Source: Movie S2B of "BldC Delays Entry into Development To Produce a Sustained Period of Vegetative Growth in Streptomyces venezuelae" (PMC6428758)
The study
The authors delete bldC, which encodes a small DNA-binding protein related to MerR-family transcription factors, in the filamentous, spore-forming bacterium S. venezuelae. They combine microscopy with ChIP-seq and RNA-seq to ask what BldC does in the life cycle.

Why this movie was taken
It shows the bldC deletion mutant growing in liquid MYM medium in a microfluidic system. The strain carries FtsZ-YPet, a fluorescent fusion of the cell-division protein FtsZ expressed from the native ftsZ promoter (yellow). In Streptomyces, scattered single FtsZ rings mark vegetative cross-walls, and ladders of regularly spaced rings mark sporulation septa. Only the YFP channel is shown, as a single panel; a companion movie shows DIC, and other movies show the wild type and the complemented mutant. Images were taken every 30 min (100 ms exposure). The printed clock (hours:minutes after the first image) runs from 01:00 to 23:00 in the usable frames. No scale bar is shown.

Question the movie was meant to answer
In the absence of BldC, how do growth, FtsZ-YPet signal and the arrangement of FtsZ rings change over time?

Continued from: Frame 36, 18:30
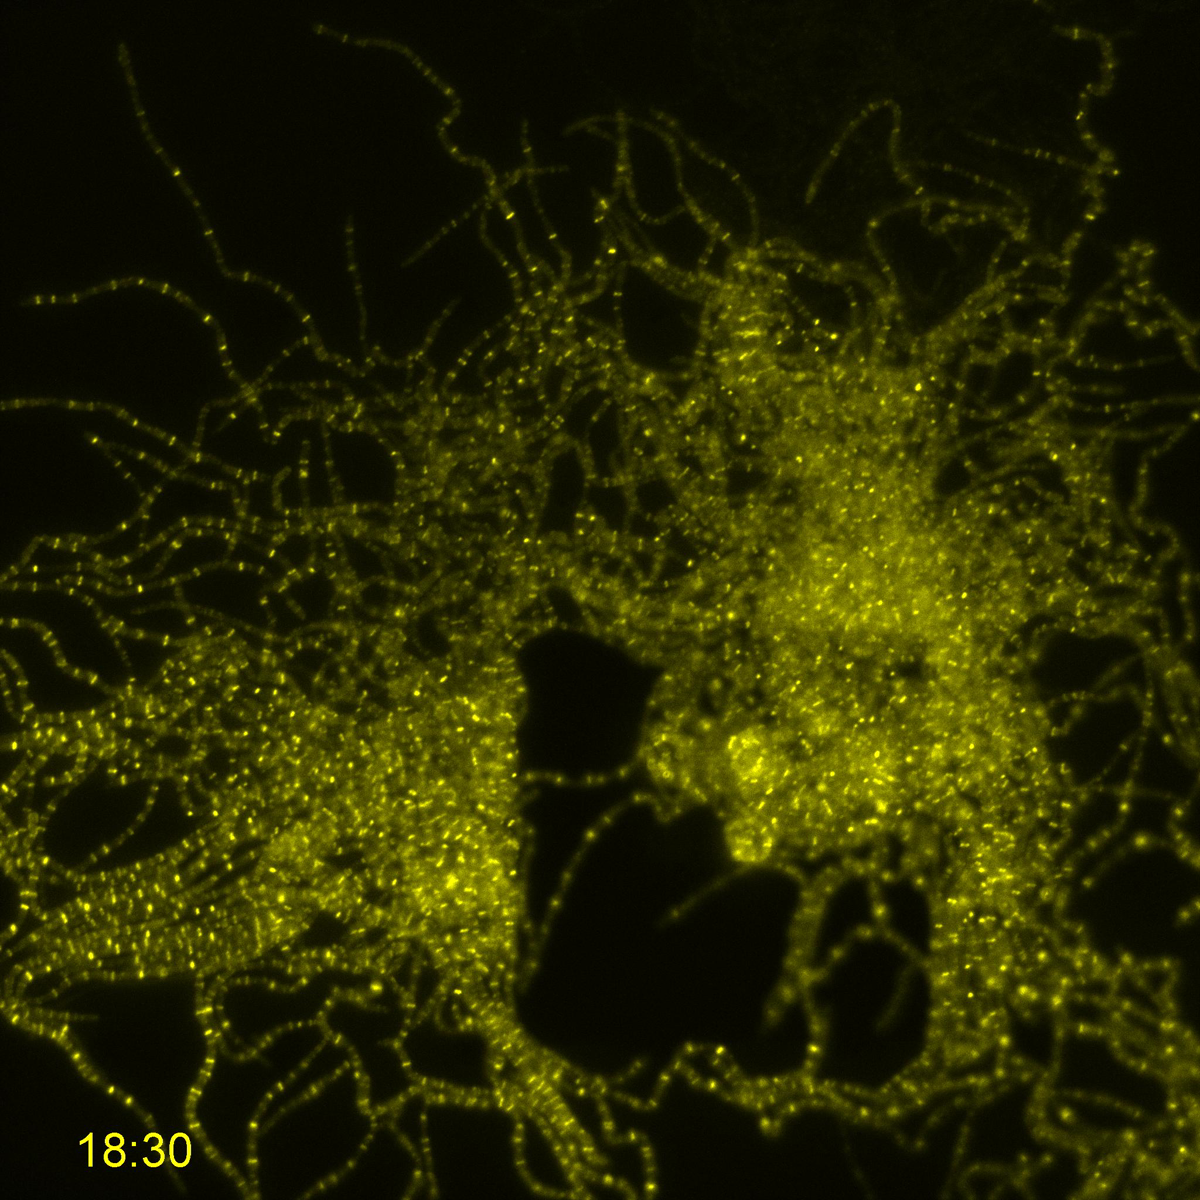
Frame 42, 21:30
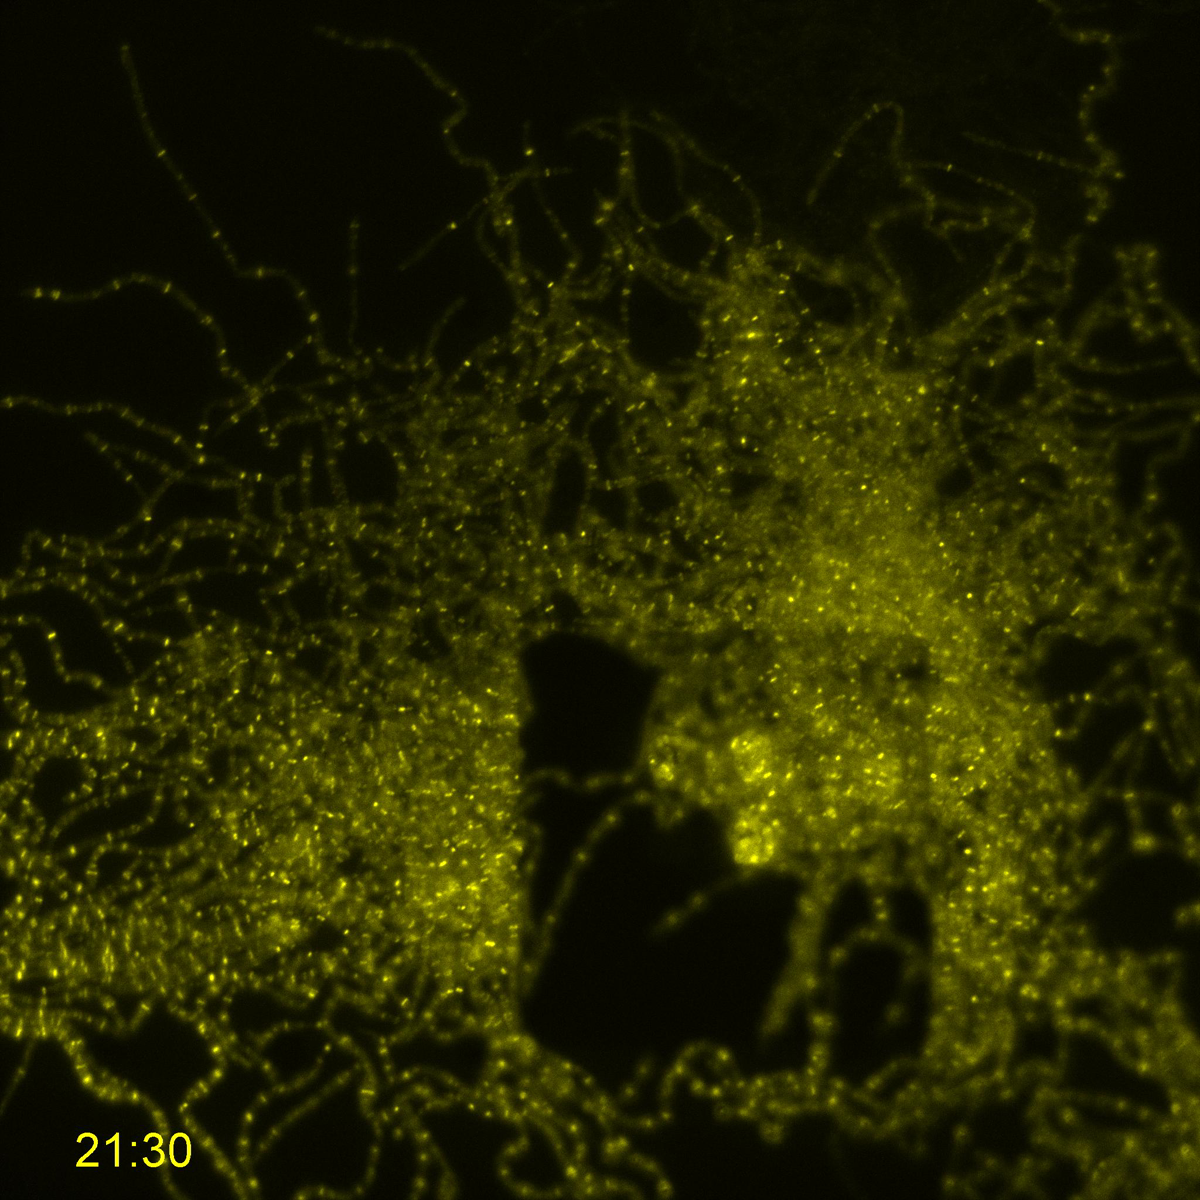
The mutant is finishing division: FtsZ rings wind down while hyphae separate into rods. The upper-left tips have not advanced, and most of their bright rings shrink to faint puncta along dim filaments. In the lower-left bundle, the serial bars remain strong to about 19:30–20:00, then become fainter by 21:30. Over the same time DIC shows septa sharpening into clear joints by 20:00, and by 21:30 many hyphae are chains of short rods offset from one another. From other work, FtsZ leaves once septa close, so bar loss here most simply follows completed division; falling synthesis and bleaching may add to it.

The rods are square-ended and roughly twice as long as the beaded prespores of the wild type, so they look more like hyphal fragments than normal spores.

Loss is uneven. Some hyphae keep strong isolated bars, so uniform bleaching is not the whole explanation. The rounded clumps beside the central gap stay bright because hyphae are packed into square chamber features, so they say little about FtsZ persistence.

The lower-left mycelium still rearranges: hyphae below the bundle shift sideways, the bundle broadens, and the oval space above it narrows as hyphae cross it. Breakage at septa probably lets segments slide past one another, with some residual interior growth.

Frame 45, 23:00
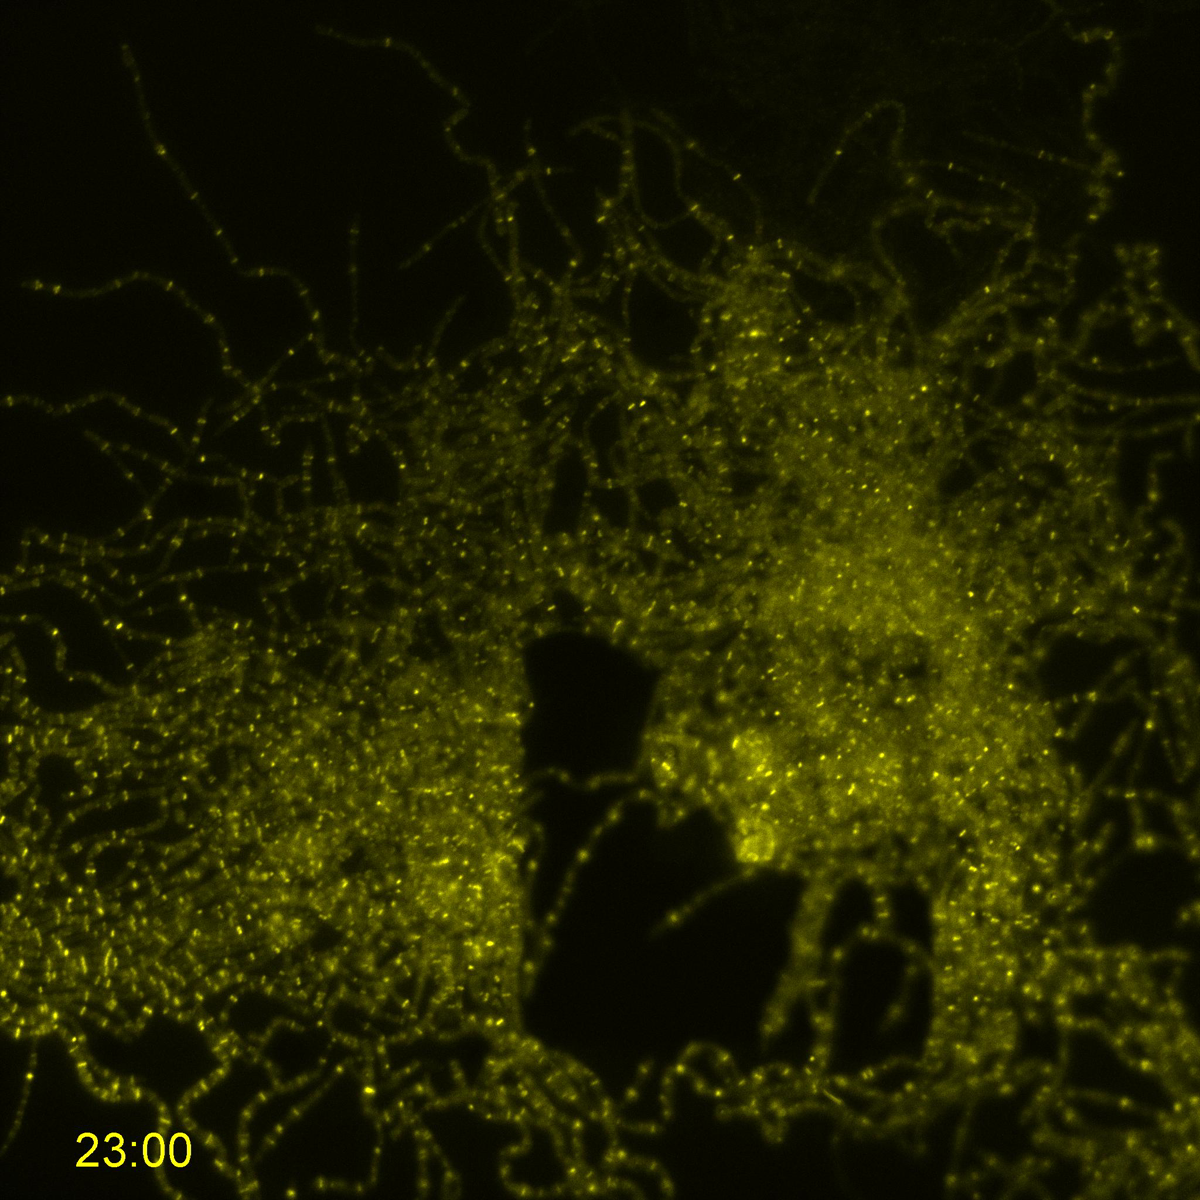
The mutant stays growth-arrested while it fragments: the upper-left tips and the hypha ending free in the central gap have not advanced since 21:30. Much of the mycelium dims a little further, yet scattered bars remain bright. FtsZ synthesis has therefore probably fallen while some assemblies persist, with bleaching or focus contributing.

In the lower-left bundle, the aligned series of bars breaks up into shorter bars at mixed angles. DIC explains this: the parallel hyphae are now chains of separate short rods, tilted and slipped relative to each other, so bars turn with the compartments that carry them. A bar remaining in a rod may be another division site or a ring that has not disassembled.

The curved hypha crossing the gap carries about half a dozen foci, spaced roughly twice as widely as rings in wild-type ladders. A similar row was there at 18:30, so it is slow septation in an arrested hypha rather than a new sporulation ladder.

The mycelium has thus completed division widely but without the wild type's bright, regular wave. The rods are longer and less rounded than wild-type prespores, so whether they are immature spores or hyphal fragments needs a spore-wall or viability test.

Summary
Without BldC, S. venezuelae septates early and continuously while it grows, then breaks into short rods. Short hyphal fragments (01:00) became small branching mycelia by 04:00, already with more bright rings than the wild type or complemented strain at that clock. Branching then multiplied tips, and rings followed behind them at a steady density from 07:00 to 14:30: about twice that of wild-type vegetative hyphae and about 60% of that of wild-type ladders. A few tips arrested by 06:00–06:30, probably by turgor loss. Outer tips slowed from about 13:00 and most had stopped by 15:00, although the lower-left bundle extended for longer. FtsZ-YPet peaked around 15:00 and fell unevenly to 23:00. The companion DIC movie shows septated compartments in an older arm by 09:30, kinking and short rods by 17:00, septa in the lower-left bundle by 18:30 and offset rods by 21:30–23:00, so many rings completed division.

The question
Growth: the mutant makes a compact, densely branched mycelium whose outer tips stop by about 15:00. FtsZ-YPet: signal is strong from the start, rises with biomass, then declines by a little under half after 15:00; stacking prevents a clean per-cell value. Arrangement: the wild type and complemented strain keep sparse rings for the first eight or nine hours, then light up with bright, regular ladders (about 09:30–13:00). The mutant lacks this long sparse phase and this wave; its rings are dense early, uneven in brightness and often laid down behind growing tips. Ladder-like series are clearest in trunks (11:30) and in the lower-left bundle (16:00–20:00). This fits BldC as a repressor that sustains vegetative growth [PMC5859096], though fluorescence and DIC alone do not show that these septa are sporulation septa.

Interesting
1. Septation and tip growth overlap for hours. In the wild type, ladders follow growth arrest [PMC8748795], so loss of BldC may uncouple the two. Confident in the overlap, moderate in that cause. Image a tip-growth marker and a sporulation-promoter reporter together with FtsZ in single traced hyphae.

2. The final rods are roughly twice as long as wild-type prespores and less rounded. Early, uneven rings could place septa too far apart, or these may be hyphal fragments that never become spores. Confident in length, low in identity. Use a membrane dye, DNA stain and a heat or detergent resistance test.

3. A mycelium near the top grows well in DIC and in focus, with a diffuse FtsZ-YPet signal roughly a tenth of its neighbours', yet one tip carries a short, evenly spaced row of foci at 07:00. Strong signal is thus not needed for growth or close ring spacing. It may express less of the fusion or have lost it in part. The low signal is clear; its cause is not. Genotyping and a constitutive second fluorophore would separate these.

